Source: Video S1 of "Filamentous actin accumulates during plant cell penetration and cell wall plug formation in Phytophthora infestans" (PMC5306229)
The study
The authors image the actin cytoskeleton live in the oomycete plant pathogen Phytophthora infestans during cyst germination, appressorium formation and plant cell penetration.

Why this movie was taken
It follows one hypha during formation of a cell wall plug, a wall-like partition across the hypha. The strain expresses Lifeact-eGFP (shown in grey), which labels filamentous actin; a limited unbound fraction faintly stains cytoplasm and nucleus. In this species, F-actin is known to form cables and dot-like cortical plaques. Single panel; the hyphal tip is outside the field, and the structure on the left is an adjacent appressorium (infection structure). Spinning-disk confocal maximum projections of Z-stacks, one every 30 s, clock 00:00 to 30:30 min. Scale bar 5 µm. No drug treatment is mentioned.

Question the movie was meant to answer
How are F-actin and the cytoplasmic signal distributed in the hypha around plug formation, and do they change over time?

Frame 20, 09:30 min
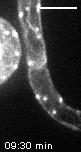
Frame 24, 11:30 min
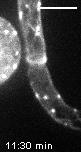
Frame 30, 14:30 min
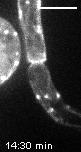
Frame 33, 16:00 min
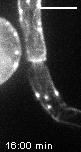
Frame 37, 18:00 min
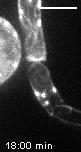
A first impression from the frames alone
Plaques and actin band drift together toward the upper segment, then the lower plaques reverse as the partition completes. Frames: plaques on both sides of the plug and the actin band creep the same way along the tube until about frame 41. The lower plaques then stop and turn back by frames 43-47, just after the neck disappears. Known: plaques of this species have been described as immobile. Inference: the cortex and cytoplasm shift as one body, and the reversal marks mechanical uncoupling across the plug. Plaque motion could then time sealing without a wall dye.

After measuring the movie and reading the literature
Actin dots turn back around plug closure
In one late-blight hypha, actin dots below a forming wall plug creep toward the growing tip for about 20 minutes and then, at about the time the plug closes, slide back 0.5 to 0.7 micrometres before they dissolve.

Not testable here: no other movie shows a closing plug, and no dye or bleaching was timed to this turn. Everything on the reversal rests on 1 of 1 hypha.

A Phytophthora infestans germ tube that empties its base walls it off with a plug. This movie is the hypha of the paper's Fig 3, tip upward. The first reader saw plaques on both sides and the actin band creep tipward, then the lower plaques turn back as the plug closed.

The motion is seen. The neighbouring appressorium drifts up only 0.33 um by frame 41, while lower plaques travel up to 23 px (about 3 um) vertically. It starts at frame 1 rather than 16, and one upper plaque stops by frame 26. After drift correction, three lower units have centroid minima at frames 41-42 and move back 0.51-0.72 um by frame 48, against about 0.07 um of background drift. Two of three have resolved turning points, at 43.8 [40.2-45.5] and 41.2 [39.0-43.0]. The third is a fusing pair whose spot-peak track does not reverse. With bright spots clipped, flow in the plaque zone changes from -0.18 to +0.11 um/min, but the rear texture only stops.

Closure falls at about frames 40-41 by eye and at 20 min, frame 41, in the paper. The turn coincides within roughly two minutes; which came first is not resolved.

The interpretation is partly supported. The cortex does not move as one body: speeds differ severalfold and lower plaques approach the band from 6.1 to 4.7 um. Loss of a tipward pull on sealing is the best explanation (about 0.5, inferred), helped by the paper's FRAP isolation. Against it, plaques brighten before closure and fuse and dissolve around the turn, one rear feature stops only at frame 46.5, and one upper plaque turns basally too. Breakdown of the dying remnant remains a serious rival (0.3).

In two movies without a closing plug, 12 of 13 and 4 of 4 tracks drift tipward, mostly with no turn-back, though one short track returns 0.52 um. This control is suggestive, not decisive.

The paper already reports tipward migration, unusual plaque dynamics and plaque loss at completion. The reversal is not in the text read or in Figs 3-4, nor in the passages opened elsewhere; the earlier plaque paper could not be found. Arrest on sealing is ordinary; the backward slide is a small addition worth checking with a wall dye.

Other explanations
1) Contraction or breakdown of the dying remnant, independent of flow. FOR: plaques fuse, brighten and dissolve and the remnant pulls into strands at f38-56; units differ in timing. AGAINST: brightening begins minutes before the turn. About 0.3.
2) Centroid artefact from fusion and saturation. FOR: left unit reverses in one method only. AGAINST: right and deep plaques do not fuse with another tracked plaque and turn in both methods; clipped images agree. About 0.1.
3) Stage or hyphal drift. FOR: landmarks move 2.4 px up and 0.5 px back; bend edge noisy. AGAINST: reversal is several-fold larger (0.5-0.7 um against 0.07). About 0.05.
4) Plug growth pushing the remnant back. FOR: wall is deposited centripetally. AGAINST: the protruding side is described as pointing tipward; band edge holds still at f44-47. About 0.05.
For the band's shift: ring sliding, as in Neurospora, or the plug's tipward protrusion explains it as well as a whole-cortex shift.

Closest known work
PMC5306229 (source, opened), nearest: same hypha, tipward plaque migration, closure time, isolation; left as new: only the turn-back of lower plaques and its rough timing. 
PMC4011870 (Neurospora septum actin, passages opened): proto-ring moves about 4 um forward before constriction; like the band shift; no basal recoil in passages read. 
PMC3098242 (Ustilago retraction septa, passages opened): septa leave empty collapsed sections; no particle reversal in passages read. 
PMC6775453 (P. palmivora nuclei, passages opened): nuclei dragged with cytoplasm; no plug closure. 
PMC2695808, PMC5745230: abstracts in search only, not opened. The earlier plaque paper (ref 21 of source) was not found, so it is unchecked.

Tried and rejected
Stage drift as whole cause of the reversal. Rigid one-body motion. Unused because they failed their own positive case: upper-segment texture flow gave about zero although upper plaques visibly move; step correlation gave no signal even within one side; automated neck width stayed 17-23 px through closure, so closure time rests on inspection and the authors' value. Outer wall edge unstable at two of three bend positions. Upper-side breakpoints scatter from f26 to f54: no common upper response at closure.

